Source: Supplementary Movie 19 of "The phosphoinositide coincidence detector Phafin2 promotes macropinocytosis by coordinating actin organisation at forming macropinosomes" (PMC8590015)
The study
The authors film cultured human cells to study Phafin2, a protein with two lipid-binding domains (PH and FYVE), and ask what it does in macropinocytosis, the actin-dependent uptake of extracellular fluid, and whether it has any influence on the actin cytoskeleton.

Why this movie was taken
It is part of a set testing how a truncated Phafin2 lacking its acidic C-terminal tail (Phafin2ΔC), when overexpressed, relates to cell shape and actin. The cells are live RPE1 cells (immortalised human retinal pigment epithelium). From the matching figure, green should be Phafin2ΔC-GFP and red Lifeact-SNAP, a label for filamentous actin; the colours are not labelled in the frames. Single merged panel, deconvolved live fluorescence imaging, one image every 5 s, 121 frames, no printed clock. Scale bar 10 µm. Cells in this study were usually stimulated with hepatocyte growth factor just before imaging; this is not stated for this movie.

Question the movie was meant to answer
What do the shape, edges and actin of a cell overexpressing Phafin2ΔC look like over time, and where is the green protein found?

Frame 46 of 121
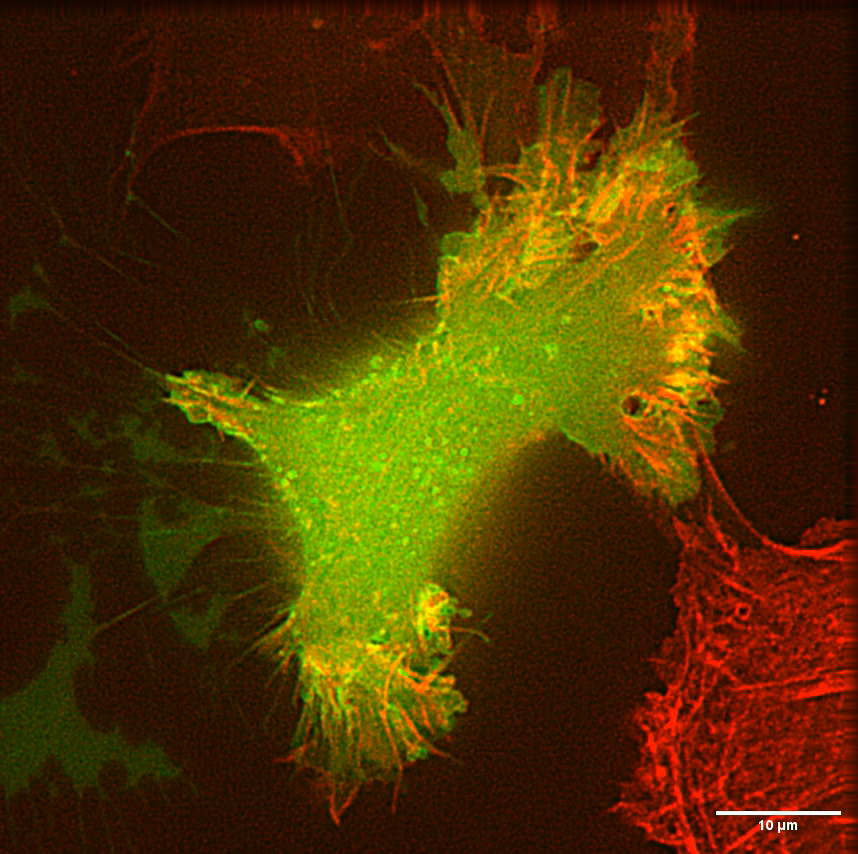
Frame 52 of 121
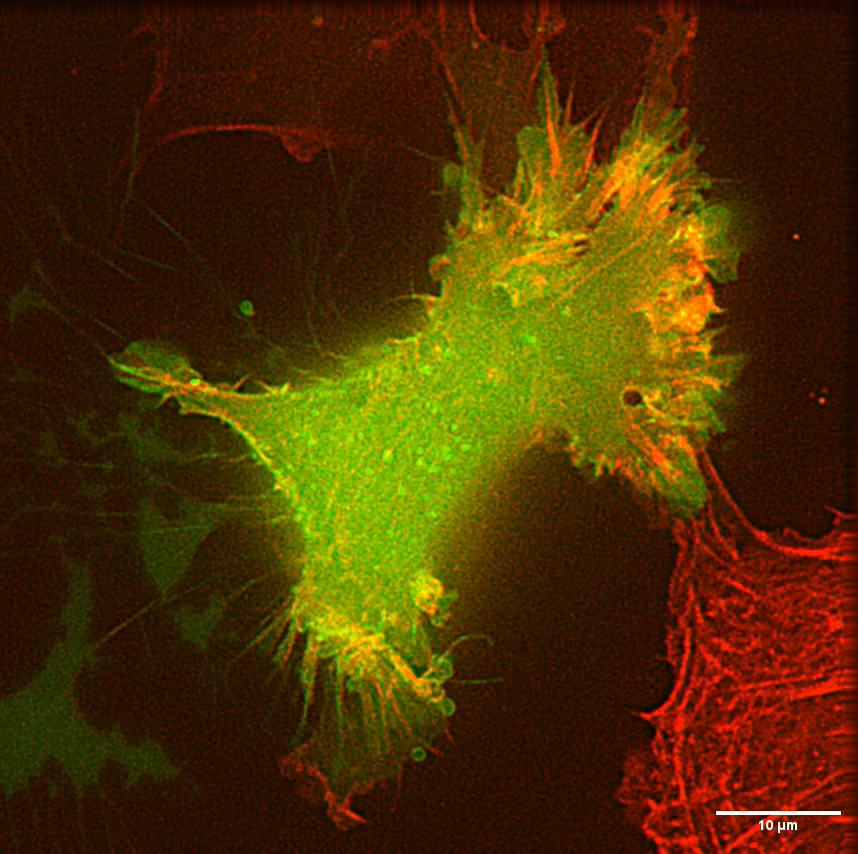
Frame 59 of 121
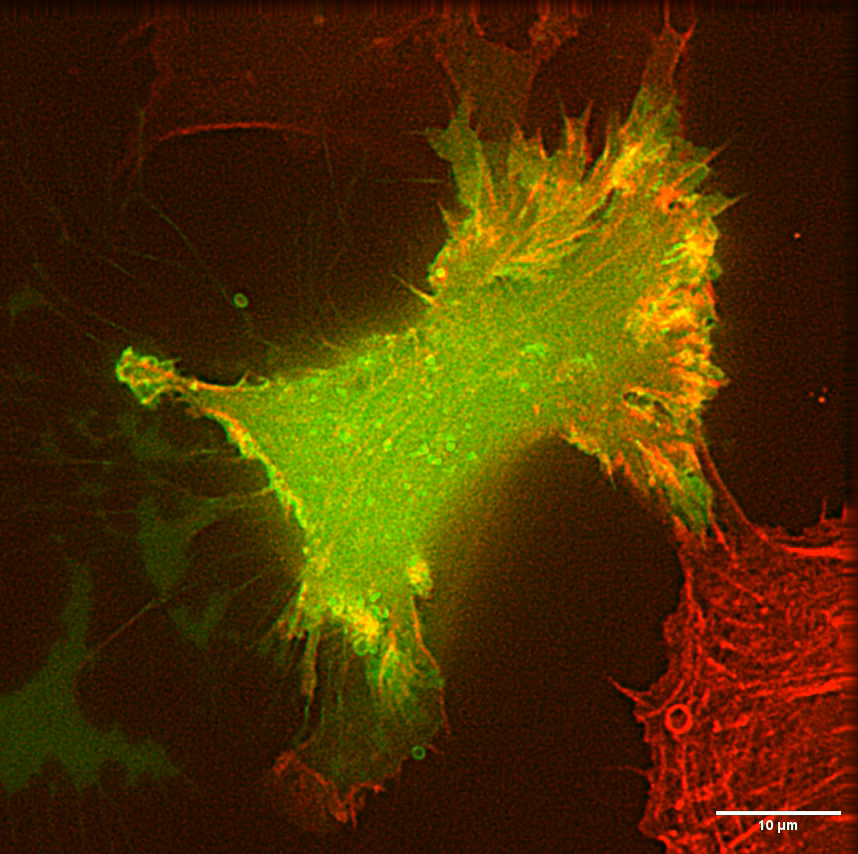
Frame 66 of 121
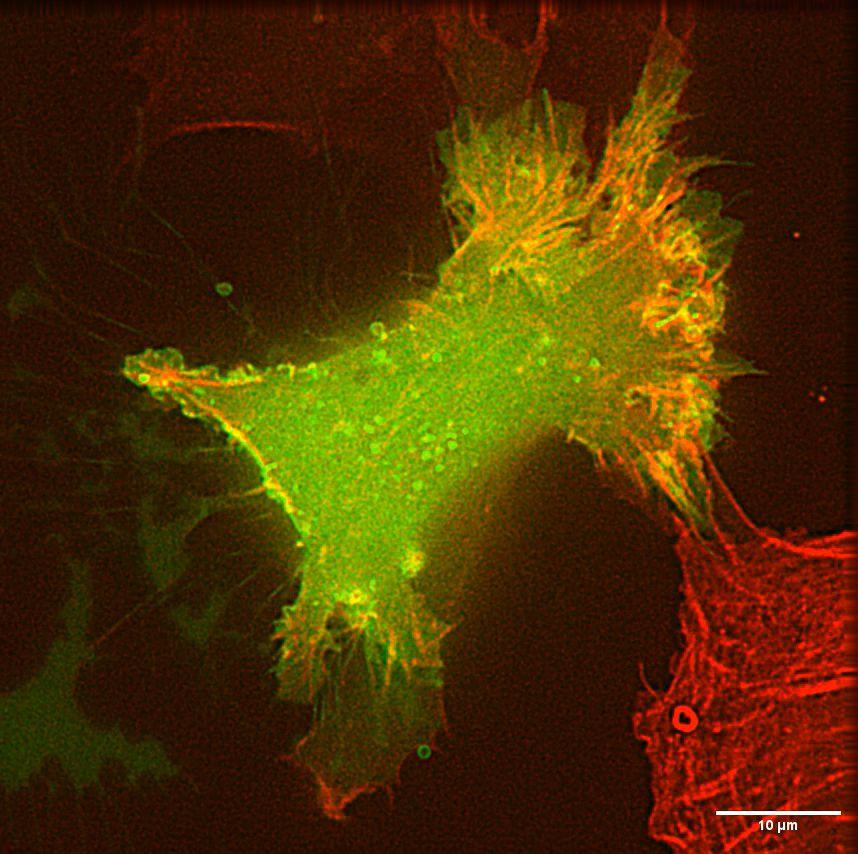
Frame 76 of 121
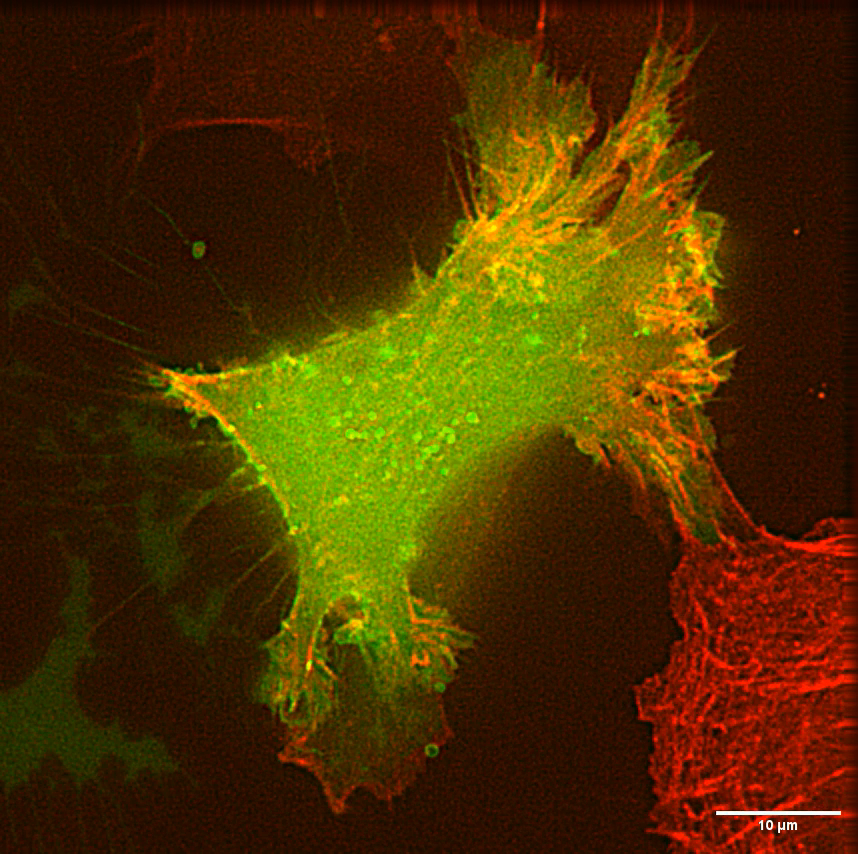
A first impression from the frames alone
A shed bead travels away from the cell, slows, and ends near an older bright spot on the strand network. Frames show: the bead leaves the margin and moves outward by roughly 12-13 µm along one line. It covers most of this by about frame 90, stalls or shifts slightly back near frames 93-100, then creeps on. It ends close to where a small Phafin2ΔC-positive spot already sat on the strands in frames 1-14. Inference: a released retraction fibre may recoil toward a fixed anchor and carry a detached bleb or migrasome-like body. Decelerating, directed motion fits viscoelastic recoil better than drift. Outward transport is unexpected because retracting material usually follows the cell body.

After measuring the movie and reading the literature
One free vesicle slides outward along a strand
One membrane-bounded body about a micrometre wide came into view beside a retracting cell and, over about six minutes, travelled 13 micrometres outward along a thin strand whose outer part could be seen before and after it passed.

What cannot be tested comes first. The movie has no membrane dye, no outer-surface label and no z-stack, and the release was not filmed. Which cell shed the body, whether it sits on or in the strand, and what drives it stay open. Everything below is one bead.

As this Phafin2ΔC cell pulls back its upper-left edge, thin green strands remain. At frame 46 a green ring about 1 µm wide appears beside one, already clear of the cell; it is absent at frame 44 and only hinted at in frame 45. It carries an off-centre Lifeact spot, though a channel offset was not ruled out.

It then travels 13.2 µm outward in 375 s after drift correction, close to one line, with 63 of 75 steps outward and nearly ballistic spread. The first reader's observation holds. Of two free rings tracked, one made this run; the other, at the cell's foot, moved about 1.3 µm and may be stuck to the glass.

The recoil reading is poorly supported. An exponential does fit better than a line, but the bead creeps at 2 µm/min, bursts at 7.5 only after 95 s, reverses by about 1 µm, then speeds up again. At 8-10 µm along the path the strand has similar brightness and position before and after the bead passes. That part was not reeled in. Three measurements limit this. The inner strand, at 5-6 µm, was not detectable before passage, so it could have been out of focus or newly drawn out. The distal end dimmed before the bead reached it. The strand's bend seemed to shift as the bead came.

The best reading is an attached vesicle moving along the strand, at about 60%. A swelling within the strand, or a junction drawing membrane from one tube to another, remains possible; the bead's off-line position only slightly favours attachment.

In four other movies no outward run was seen (0 of 4). Movie 20 has moving swellings on retraction fibres, the clearest inward; the others were only sampled.

The passages and figure read in the paper report retraction, blebs and protrusions for this cell, not the bead. Nearest in print, large vesicles glide both ways along neurites, in stop-and-go fashion, at speeds that include this one; puncta also move on retraction fibres. This is a new example of a known kind, and only its setting and outward direction are fresh.

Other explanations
1. Swelling (pearl) of the strand carried by lipid or fluid flow: about 20%. For: swellings move on fibres in Movie 20 and in print. Against: sudden arrival in focus; off-line position.
2. Bead as a junction of two tubes, drawing out an inner tube while taking membrane from the outer one: about 8%. For: inner strand seen only after passage; shifting bend. Both tubes can look still as a body passes, so outer-strand persistence does not exclude it. Against: focus alone could hide the inner strand earlier.
3. Elastic recoil of a released fibre carrying the bead (first reader): about 5%. For: exponential fits best of three curves; distal strand dims. Against: time constant 239 s is a large part of the 375 s record, fastest run starts 95 s after arrival, 1 µm reversal and re-acceleration, outer strand still in place behind the bead.
4. Fluid flow pushing a loosely held bead: about 4%. Against: foot ring nearly still, but that ring may be stuck to the glass, so the control is weak; reversal and burst argue against steady flow. Stage drift is excluded as the main cause (under 0.5 µm after frame 46).
5. Pull from the red-only neighbour near the distal junction: about 3%. The direction fits; the strand is green, so at least partly from a Phafin2ΔC cell.

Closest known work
Nearest: PMC8275823 (opened, passages): large astrocyte vesicles move on the outside of neurites, anterograde 31%, retrograde 35%, both 35%, stop-and-go, 0.011-0.412 µm/s, mean 0.126; passive by receptor/actin, a minority by themselves. Same: large vesicle, stop-and-go, outward possible, speed in range (here net 0.035 µm/s). Differs: neurites, not a strand beside a retracting epithelial cell.
PMC9950420 (opened, passages): small puncta move along retraction fibres and merge into swellings; tension-induced swellings move along tubes. Same: mobile bodies on such fibres. Differs: formed in the fibre; no outward 13 µm run in the passages read.
PMC6334941 (opened, passages): theory for bodies inside tethers; diffusion over 10 µm far too slow, so a drive is needed; tubes stay still as the body passes. Differs: enclosed solid body.
PMC7693753 (opened, passages): vesicles cut from filopodial tips; no transport found there.
PMC2518865 (not opened, abstract): directed retrograde virus transport on filopodia and retraction fibres. Differs: direction, size.
PMC3496552 (not opened, abstract): microvesicles follow endothelial filopodia.
Left as new: only the setting and direction, one large body going outward on a strand left by a retracting epithelial cell, n = 1.

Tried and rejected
Linear, square-root and exponential fits: exponential best but misses burst and reversal, with structured residuals by eye. Strand loss behind the bead: not found for s = 8-10 µm; untestable further in, where the strand was not visible beforehand. Field drift: two regions agree to about 1 px; changes net travel by about 0.3 µm. General flow: foot ring nearly still; weak control; first crop missed it and was redone. Detachment from the nearby margin: no precursor in frames 38-44. Movie 20: straight-line kymograph shows inward diagonal traces on one fibre, but peak picking was too sparse for a speed, so none is claimed.

